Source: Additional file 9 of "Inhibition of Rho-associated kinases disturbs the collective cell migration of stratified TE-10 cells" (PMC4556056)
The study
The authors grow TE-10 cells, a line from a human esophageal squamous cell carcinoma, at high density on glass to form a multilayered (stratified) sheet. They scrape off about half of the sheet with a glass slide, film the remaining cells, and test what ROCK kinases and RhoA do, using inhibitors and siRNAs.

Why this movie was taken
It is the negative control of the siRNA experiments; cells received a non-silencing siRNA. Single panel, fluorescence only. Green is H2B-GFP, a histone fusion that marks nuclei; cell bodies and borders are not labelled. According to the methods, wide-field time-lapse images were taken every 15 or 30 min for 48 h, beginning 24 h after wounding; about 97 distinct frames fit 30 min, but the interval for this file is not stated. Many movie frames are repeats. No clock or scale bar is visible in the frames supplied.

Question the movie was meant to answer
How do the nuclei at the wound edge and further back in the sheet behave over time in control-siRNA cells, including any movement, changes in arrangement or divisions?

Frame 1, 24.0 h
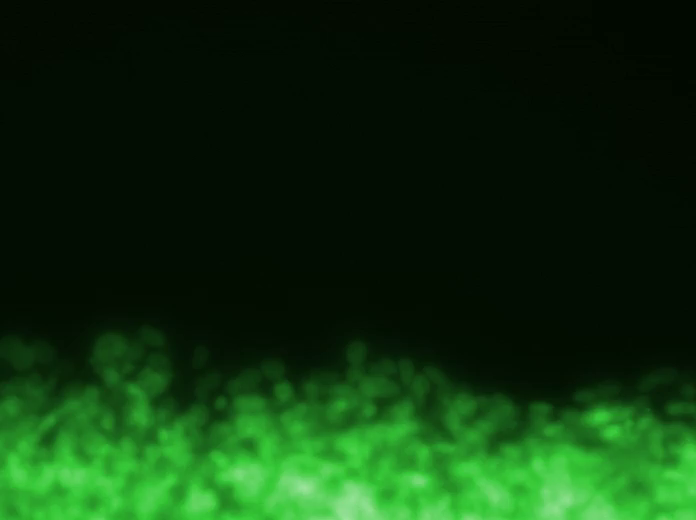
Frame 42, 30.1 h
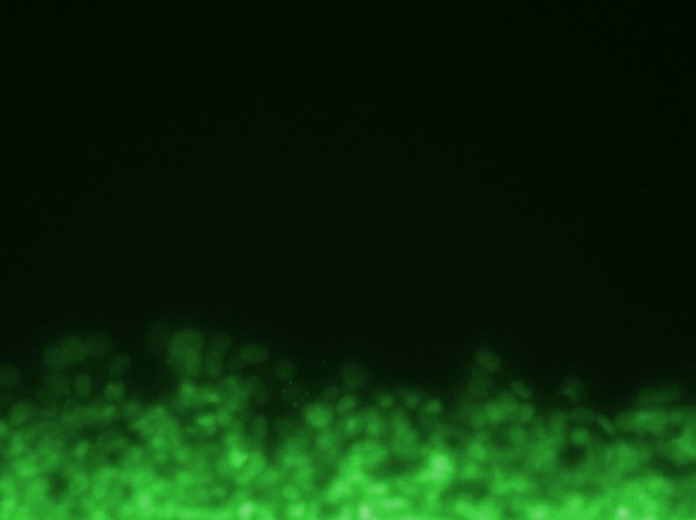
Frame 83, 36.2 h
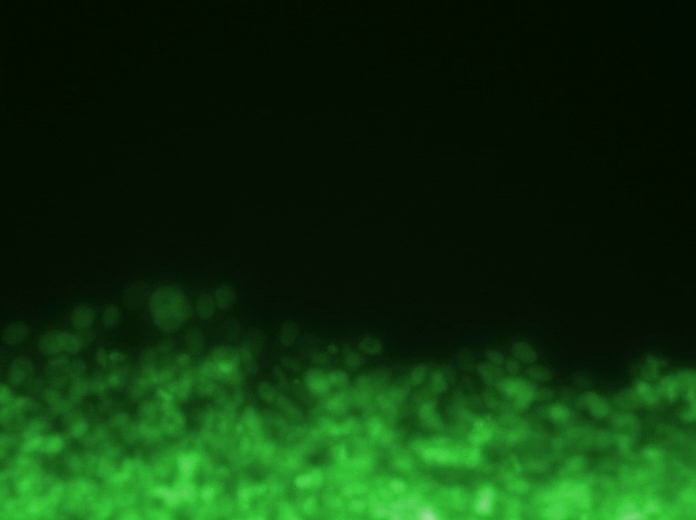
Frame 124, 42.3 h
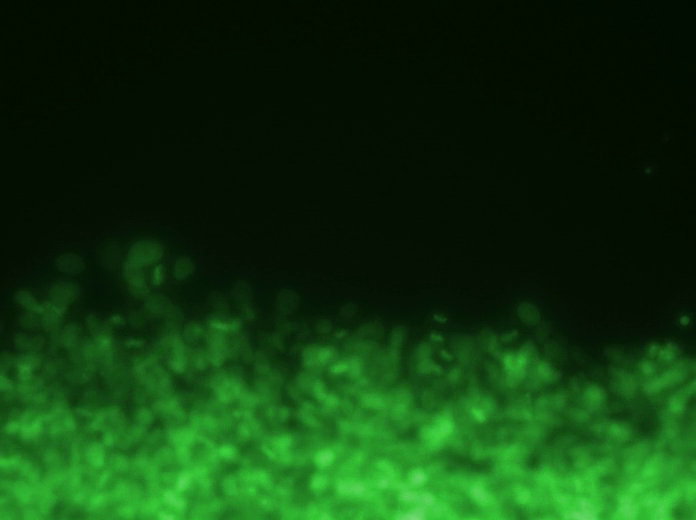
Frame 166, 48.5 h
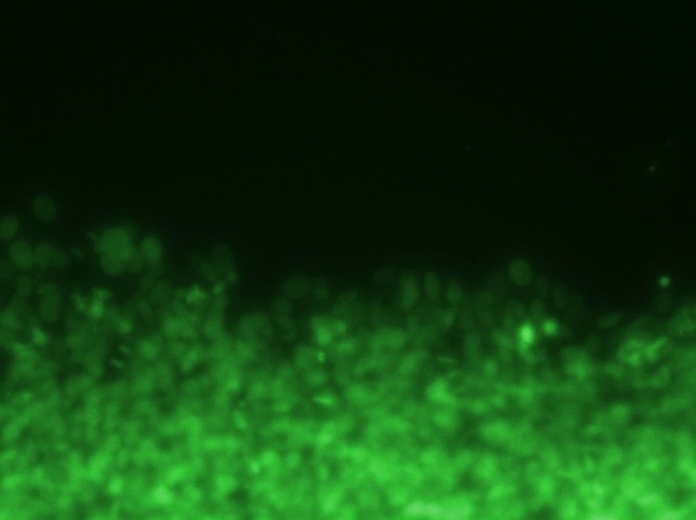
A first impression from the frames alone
A probably trinucleate cell rounds up and divides three ways at the free edge. Seen: a Y-shaped chromatin figure at about 33.5 h, then several separate masses by 34.8 h. The notes add three overlapping nuclei merging into one condensed mass at 32.6 h and three cell lobes in the paired phase-contrast film. Known: extra centrosomes, often from failed cytokinesis or fusion, can give multipolar spindles. Inference: the control sheet holds multinucleate cells that stay at the edge and can reduce their nuclear number by dividing into three. RhoA and ROCK act in both cytokinesis and cortical tension, so this matters for reading the knockdowns.

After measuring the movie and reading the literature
Cancer cell with three nuclei divides three ways
At the free edge of a cultured esophageal cancer sheet, one cell that appears to hold three nuclei gathers its chromosomes into a single Y and pinches into three lobes, each with its own chromatin, although the lobes may merge again half an hour later.

Untested first: no membrane, tubulin or centrosome label exists, so the lobes' fate, the spindle and its cause cannot be checked; and one phase image speaks against lasting separation.

The event itself is real, in one cell. Three nuclei at the left front of the control sheet sit side by side for seven to eight hours. In one imaging interval all three give way to a single condensed mass; no nucleus is left behind and neighbours stay in place. The mass becomes a Y for two images, then three masses. At a fixed threshold, GFP in mass, Y and products is about 51k, 48k and 45k. Wider boxes rise by about 31% on condensation and then fall by about a third, so conservation is only rough.

The paired phase movie settles the main rival. One large round cell encloses the Y; at frame 71 it is three lobes, each over one chromatin mass. A fourth lobe is a neighbour with its own plate, which divides in two at the next image. It is an ordinary-division control, and it shows that the 'several masses' at 34.8 h come from two cells. Shared cytoplasm before mitosis is inferred.

That such cells reduce their nuclear number is not shown. Half an hour after the lobes appear, phase shows one smooth fan over all three nuclei. The lobes may have rejoined, or thin borders may be invisible. Later overlap prevents tracking.

Across four nuclear movies I found four multipolar figures: this one, a four-armed and a three-armed figure in ROCK siRNA, and a Y unsplit at movie end in RhoA siRNA. Clean three-lobed phase was seen only here; the ROCK tripolar phase was unclear. Of five touching-nuclei clusters followed into mitosis, three became multipolar, one RhoA cluster divided in two and one vehicle cluster showed no anaphase. Several nuclei therefore do not dictate multipolar division, and the sample was picked by eye and a detector of incomplete recall. Conditions cannot be compared.

The source passages and figures I saw count divisions and stress mitosis at the edge without mentioning multipolar cells; other figures were not opened. Multipolar mitoses are reported in esophageal carcinoma lines (PMC3094318), and multipolar or bipolar division of multinucleate cells is known from live imaging (abstracts). This is a well-documented single instance of known behaviour, useful mainly as a caution when scoring divisions in these movies.

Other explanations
(1) Two overlapping cells in separate mitoses: against, one round outline encloses the whole Y and becomes three lobes; the separate neighbour is resolved. About 3%. (2) Apoptotic fragmentation or blebbing: against, ordered condensation, Y plate, synchronous separation, then decondensation. About 1%. (3) Tripolar mitosis of a cell with fewer than three nuclei plus overlying bystander nuclei: against, no bystander remains at frame 60; for, the right nucleus is dimmer than the other two and no cell border is visible before rounding. About 10%. (4) Frame repeat, splice or drift artefact: against, four successive distinct images, stable neighbours, paired phase. Under 1%. (5) Lobes rejoin into a bi- or trinucleate cell (a fate, compatible with the main reading): somewhat favoured by frame 74, about 55%; needs a membrane label.

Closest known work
Nearest paper opened: PMC3094318 (the passage search returned only header and references, so what I know is its abstract opening): multipolar mitoses in aneuploid esophageal squamous carcinoma and Barrett's lines. Same tumour type and mitotic figure; left as new here is only the live sequence from three nuclei to three lobes at the free edge of a TE-10 stratified sheet, n = 1. Its body text was not seen, so it may contain related detail. Not opened, abstracts only: PMC6721694, live imaging of polyploid cancer cells from slippage, cytokinesis failure or fusion dividing multipolarly after heat; PMC4891019, cytokinesis regression, multinucleation and multipolar mitosis after chrysotile; PMC5355243, binucleated intermediates dividing bipolarly or multipolarly, matching the mixed outcomes here; PMC10185344, ROCK inhibition, binucleation then multipolar mitosis in BRCA2-deficient cells; PMC3382600, multi-daughter division under confinement.

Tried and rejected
Counting multipolar divisions per condition: a bright-chromatin detector with ranked montages recovered the index event, the RhoA Y and the ROCK four-armed figure, but the ROCK Y appeared only in a neighbouring crop, so recall is incomplete and no rates are given; the vehicle movie was saved but never run through it. First detector run gave no output. Forward tracking beyond frame 84 failed because daughters overlap each other and neighbours. A second RhoA figure (frames 266-276) came from two touching nuclei, looked bent, and divided in two: counted against. Vehicle cluster: one mass, no anaphase seen to frame 280: counted against. DNA content not claimed: H2B-GFP varies with cell and focus. Phase of the ROCK tripolar event showed no clean rounding or three lobes.

